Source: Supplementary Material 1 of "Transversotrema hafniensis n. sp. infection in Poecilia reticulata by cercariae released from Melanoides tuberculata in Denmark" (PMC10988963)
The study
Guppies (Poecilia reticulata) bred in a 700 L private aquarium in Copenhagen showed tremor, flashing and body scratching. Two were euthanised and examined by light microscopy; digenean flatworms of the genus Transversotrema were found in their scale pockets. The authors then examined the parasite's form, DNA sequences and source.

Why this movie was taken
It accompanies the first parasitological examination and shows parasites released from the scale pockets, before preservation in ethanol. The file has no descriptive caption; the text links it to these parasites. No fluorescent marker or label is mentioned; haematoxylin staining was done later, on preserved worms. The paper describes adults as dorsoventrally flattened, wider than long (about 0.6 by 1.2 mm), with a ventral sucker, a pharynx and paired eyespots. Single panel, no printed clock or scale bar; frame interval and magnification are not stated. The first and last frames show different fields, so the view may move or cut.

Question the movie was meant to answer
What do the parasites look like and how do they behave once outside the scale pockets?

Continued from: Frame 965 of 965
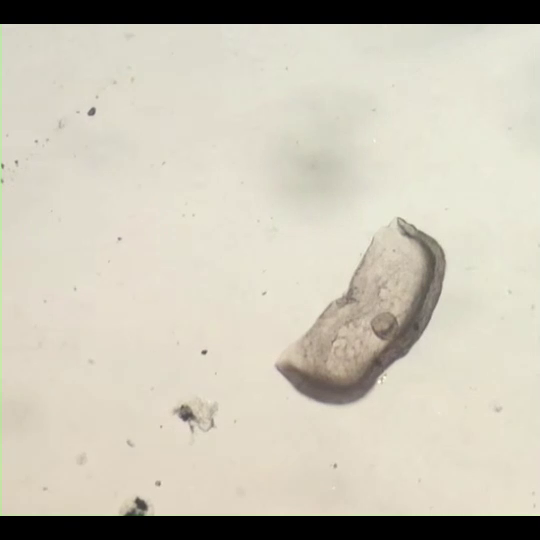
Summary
The flukes act as flat, muscular bodies in which contraction of one region pushes soft tissue of nearly constant volume elsewhere. Beside a detached guppy scale (frames 1–271), two flukes repeatedly draw in their lateral wings and spread or fold them, but do not travel. In a closer view (273–543), one fluke shortens, notches its rear margin, holds the compact form, then re-spreads one wing before the other. Comparing like postures, it turns by about 50 degrees over these frames, while its eyespots end less than a fifth of the spread width from their start; most of their forward and backward movement is reversible reshaping. In the last spread, one wing tip carries a loose particle outward (523–543). Two flukes in the next view hold still (545–633). From 635 to 965, a fluke repeatedly opens and closes like a shallow cup, probably toward its ventral side, sometimes with one wing doing most of the work. Cuts prevent me from following individuals throughout, and real time is unknown because the frame interval is not stated.

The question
The movie answers this partly. It shows clearly that released flukes are flat, wider than long when spread, and bear paired eyespots (273, 463, 545). A rimmed disc just behind the eyespots is best read as the ventral sucker (545, 789, 965), although its width relative to the eyespot spacing differs almost twofold between worms; paired lobed masses are probably testes, bordered by a gut-like loop (463, 545). The pharynx is less secure (545). Released flukes flex, fold and cup vigorously with little displacement (123–543, 635–965), although two are still (545–633). The movie shows no attachment to a host or feeding, no behaviour inside a scale pocket, and not how long the worms survive outside it.

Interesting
1. The two wings move partly independently, with staggered re-spreading (339, 461, 543) and one-sided bending (961). This could let a worm wedge one edge while holding with the other. I'm confident of the asymmetry, less so of its function. Phalloidin and nerve staining, plus filming under a transparent scale, would test it.

2. Cup opening and closing are timed differently. The last two full openings each take about 30 frames (757–785, 873–903), whereas closing takes about 45 frames in one cycle (701–745) and about 85 in the next (787–871), and an earlier roll-up is over in about ten (647–655). Slow closing is therefore not a fixed rule. Opening might rely on elastic recoil or a stereotyped muscle stroke, with closing under graded control. My confidence is moderate for the timing and low for the cause, since tilt changes the visible area and there are few cycles. Timed side-view filming, with and without muscle relaxants, would help.

3. Ordered rows of tiny units cover broad body areas (463, 545), probably tegumental spines. They could turn flexing into grip or travel between scales, and might irritate skin. The pattern is clear, but its identity is probable and its function a guess. Scanning electron microscopy and comparing movement in open fluid with narrow, textured gaps would test this.

